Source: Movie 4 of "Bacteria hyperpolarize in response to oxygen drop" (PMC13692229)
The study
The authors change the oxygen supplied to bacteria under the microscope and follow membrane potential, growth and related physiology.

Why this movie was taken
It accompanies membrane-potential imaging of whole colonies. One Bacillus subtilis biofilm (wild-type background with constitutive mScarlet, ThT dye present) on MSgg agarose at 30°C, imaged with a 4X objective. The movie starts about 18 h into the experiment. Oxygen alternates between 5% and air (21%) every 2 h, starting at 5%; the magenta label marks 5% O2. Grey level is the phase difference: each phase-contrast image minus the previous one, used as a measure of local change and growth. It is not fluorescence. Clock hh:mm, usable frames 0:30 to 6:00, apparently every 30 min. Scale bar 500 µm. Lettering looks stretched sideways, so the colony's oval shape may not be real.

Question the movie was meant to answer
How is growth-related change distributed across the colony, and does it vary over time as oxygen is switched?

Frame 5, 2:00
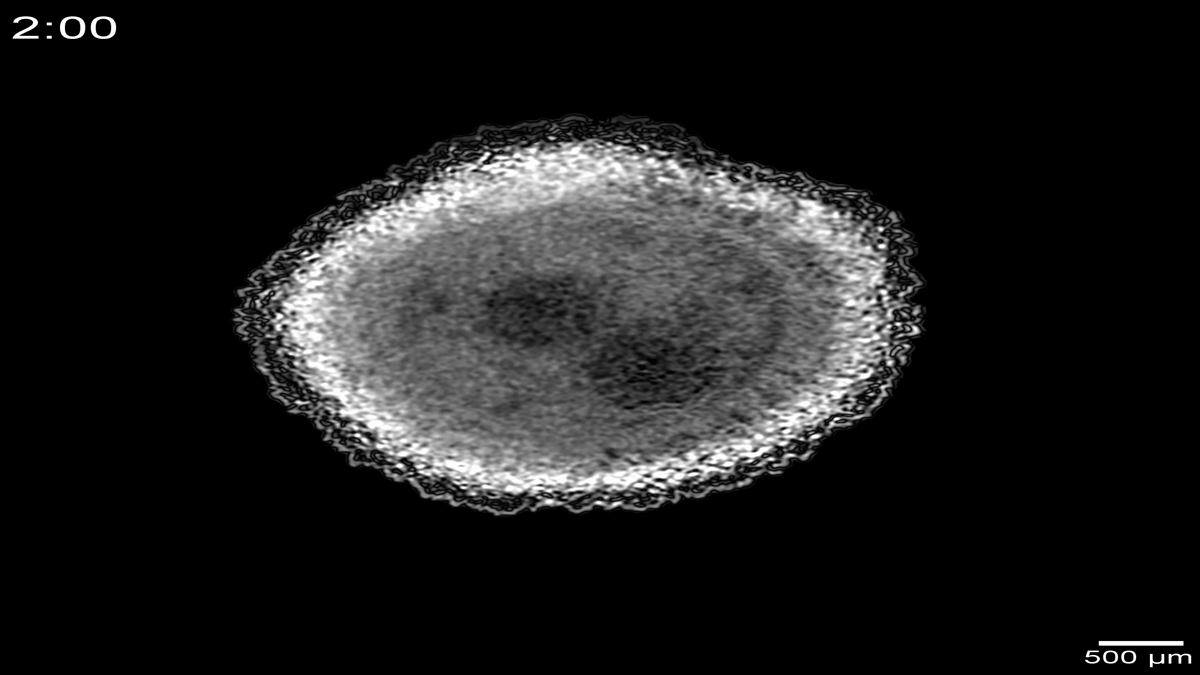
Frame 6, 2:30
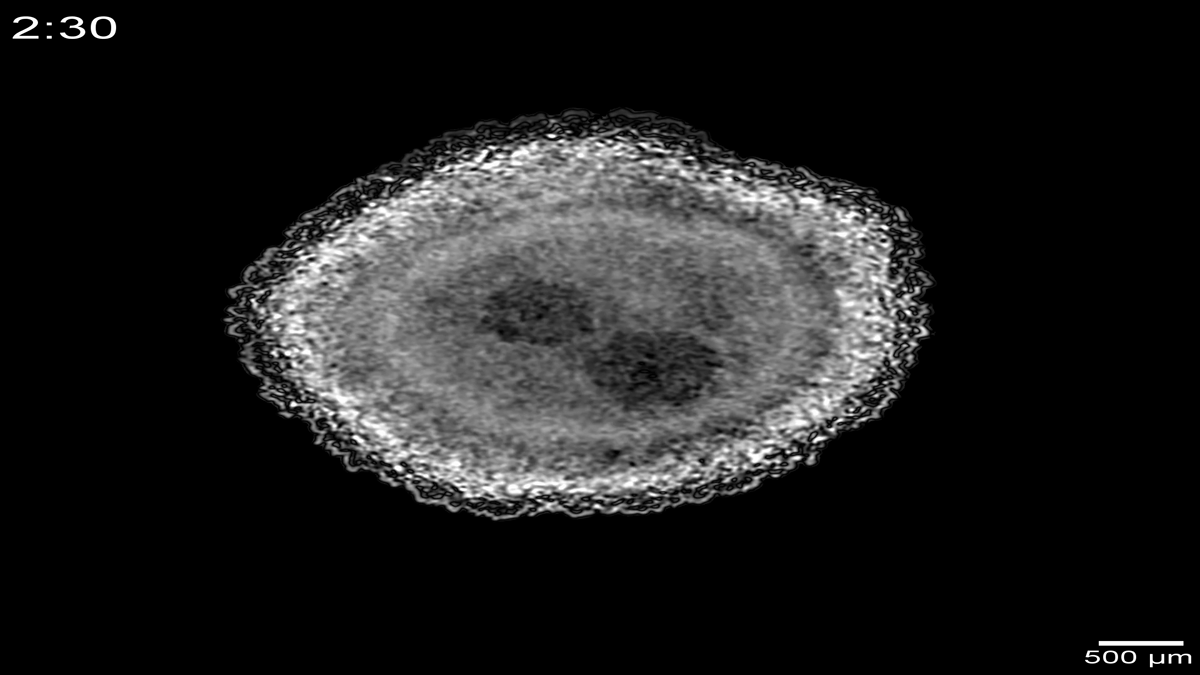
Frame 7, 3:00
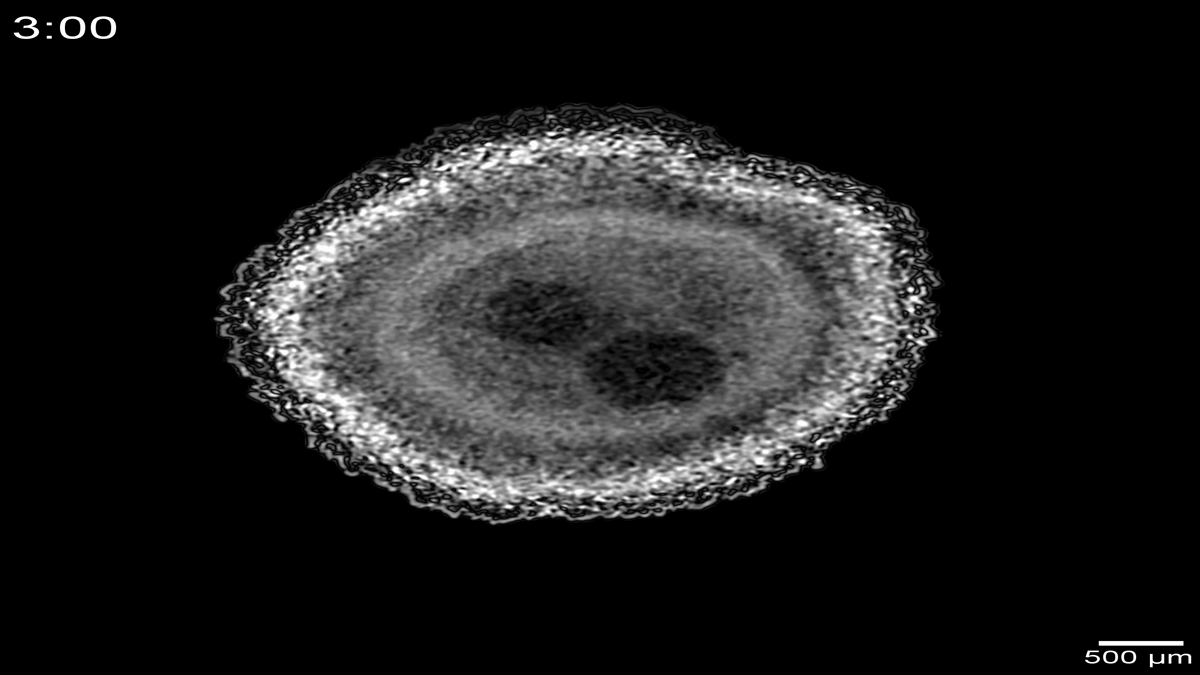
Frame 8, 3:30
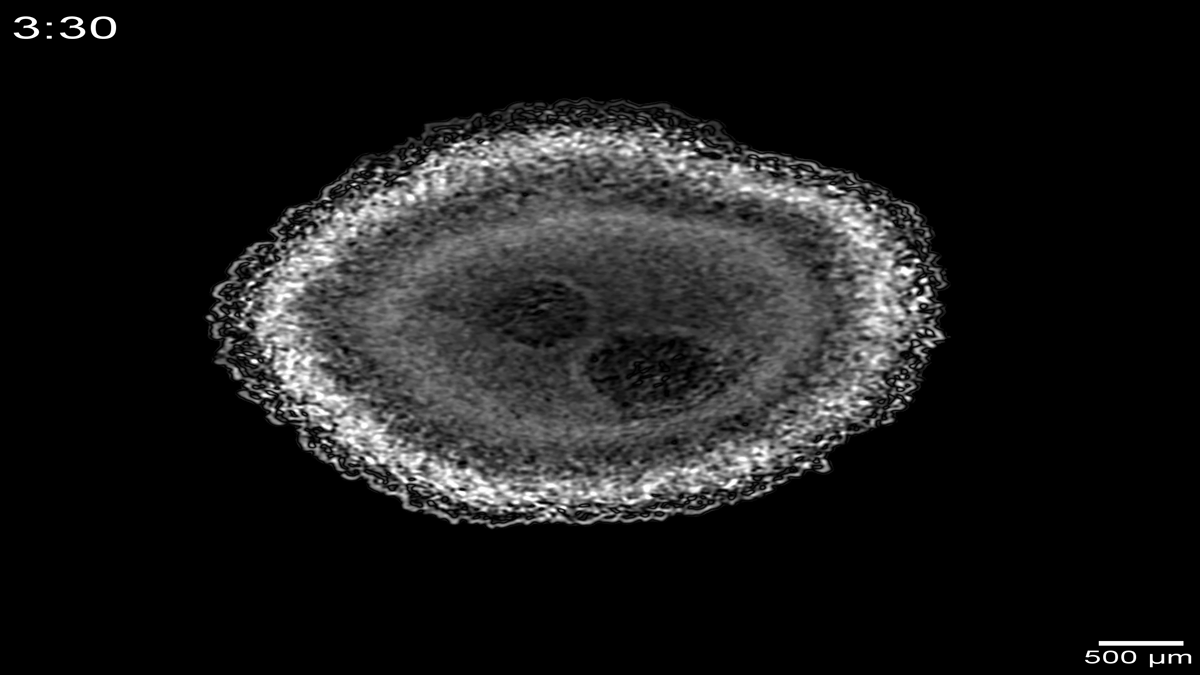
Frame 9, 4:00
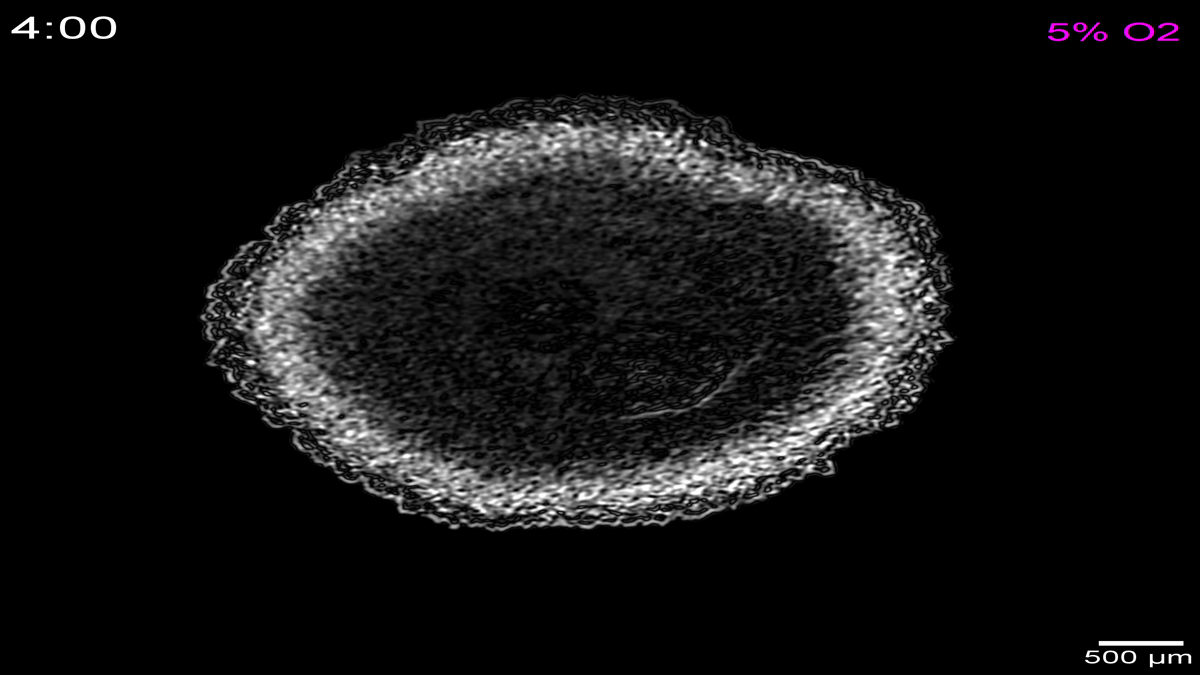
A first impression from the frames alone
The interior already changes state in a difference image whose interval should mostly precede the gas switch. Seen: the interior rises at 2:00 and 6:00 and collapses at 4:00, each in the first frame carrying the new label. By definition each frame compares an image with the previous one. If frames are about 30 min apart and stamped with the later image, the 2:00 frame covers 1:30 to 2:00, nominally all 5% oxygen, and the 4:00 frame covers air. The unusable first frame would fit stamping by the later image, since it has no predecessor. Possible explanations are a seconds-to-minutes optical response, a gas switch before the nominal time, a differencing interval shorter than the display interval, or a change that began before the switch. The companion ThT recording shifts in the same frames, which favours a real step at or just before the tick. The answer sets the response latency and decides whether this is growth, which is too slow for minutes, or a fast volume or refractive change.

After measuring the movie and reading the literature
Early colony response is probably a timing offset
The bacterial colony's interior seems to react before the oxygen is switched, but the gas probably changed well before the first relabelled picture, although a matching test in another movie did not confirm this.

The decisive evidence is missing: there is no gas log, so the switch time is inferred. The best available control also disagreed in part. In microcolonies, phase change barely falls in the first relabelled interval (48.6 to 43.7) and collapses one frame later (18.4); its recovery is also one frame late. The colony is faster. An earlier dye extrapolation placing onset 23 minutes before 2:00 is withdrawn, because it failed on the microcolony dye movie.

What is seen is firm. At 3 of 3 label changes in one colony the interior changes in the first relabelled frame: 58 to 89 at 2:00, 68 to 21.5 at 4:00 and 11 to 42 at 6:00. There was drift in the same direction before 2:00 and 4:00, and the outer interior shows little step at 2:00. Background stays at zero and the belt shows no comparable step.

The pictures are backward differences: frame 1 is blank and 12 of 12 outlines match the dye image of the same stamp. Edge ridges support one displayed step, nominally 30 minutes, in pooled data and at 2:00 and 6:00; 4:00 could not be tested alone and 2:30 was unclear.

The strongest argument is the single downshift. The 4:00 picture compares 3:30 with 4:00, yet most of the interior keeps only 20-27% of its earlier change. Gas arriving at 4:00 could not erase accumulated change. If change is additive, activity ended 6-8 minutes after 3:30. The two upshifts do not discriminate, because a late optical step would also add signal.

Labels in this study can follow the switch. Microcolonies are captioned as shifted at 2-4 h, with 2 h immediately before the drop, but labels run from 2:30 to 4:00. The colony caption uses 1.5, 3.5 and 5.5 h around switches.

A timing offset is therefore most likely, about 75%: a late clock or early gas. A fast optical response, a shorter interval, or change before the switch remain possible. The microcolony mismatch may reflect geometry or the stronger drop to 1%, but that is untested. Growth and refractive change cannot be separated.

The source lists phase-difference strips in its captions, but no figure could be opened; the text discusses edge growth only. An interior that stops growing in low oxygen fits gonococcal colonies. What remains is a caution: latency should not be read from these labels.

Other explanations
1. Fast optical or volume response with the switch at or just before the stamp (about 10%). For: could produce both upshift rises; the paper reports cell shrinkage in low oxygen. Against: at 4:00 (1 of 3 switches) it would have to cancel accumulated change; at 2:00 the signal is still higher at 2:30, so it is not a single-frame blip.
2. Differencing interval shorter than the display step (about 5%). For: 4:00 could not be tested alone and 2:30 lacks a clear second ridge. Against: pooled ridges and 2:00, 6:00.
3. Change that began before the gas switch: endogenous drift or anticipation (about 4%). For: pre-switch drift in the same direction before 2:00 and 4:00, repeated 2-h cycles. Against: the drift is smaller than the changes at 2:00 and 4:00, and at 6:00 there is no drift.
4. Forward stamping (<1%). Against: checks.
5. Scaling or focus artefact (about 3%). Against: checks.
The remaining few percent is unexplained. Growth versus refractive change is untested.

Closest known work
PMC13692229 (source, opened): same colony and plotted strips; slowed microcolony growth in low oxygen and ThT recovery within 30 min. Interior latency not discussed.
PMC9847958 (opened at passages), nearest independent paper: in gonococcal colonies a hyperpolarized shell, linked to local oxygen depletion, marks where growth stops. Same: a low-oxygen interior stops growing. Differs: oxygen self-depleted, no gas switching or difference imaging.
PMC12106844 (opened at passages): E. coli colonies with an oxygen-depleted interior; no gas switching.
Left as new: only a caution about reading latency from this movie's labels.

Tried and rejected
Dye back-extrapolation: withdrawn after failing on Movie 1. Movie 2 as phase calibration: came out against an exact match. Forward stamping: rejected. Short differencing interval: unlikely, untested at 4:00. Rescaling: no sign. Edge expansion as a timing marker: 5.6-9.1 px per frame, too gradual. Movie 1 area: depends on ThT threshold, not used. Searches: no gas-step latency study found.

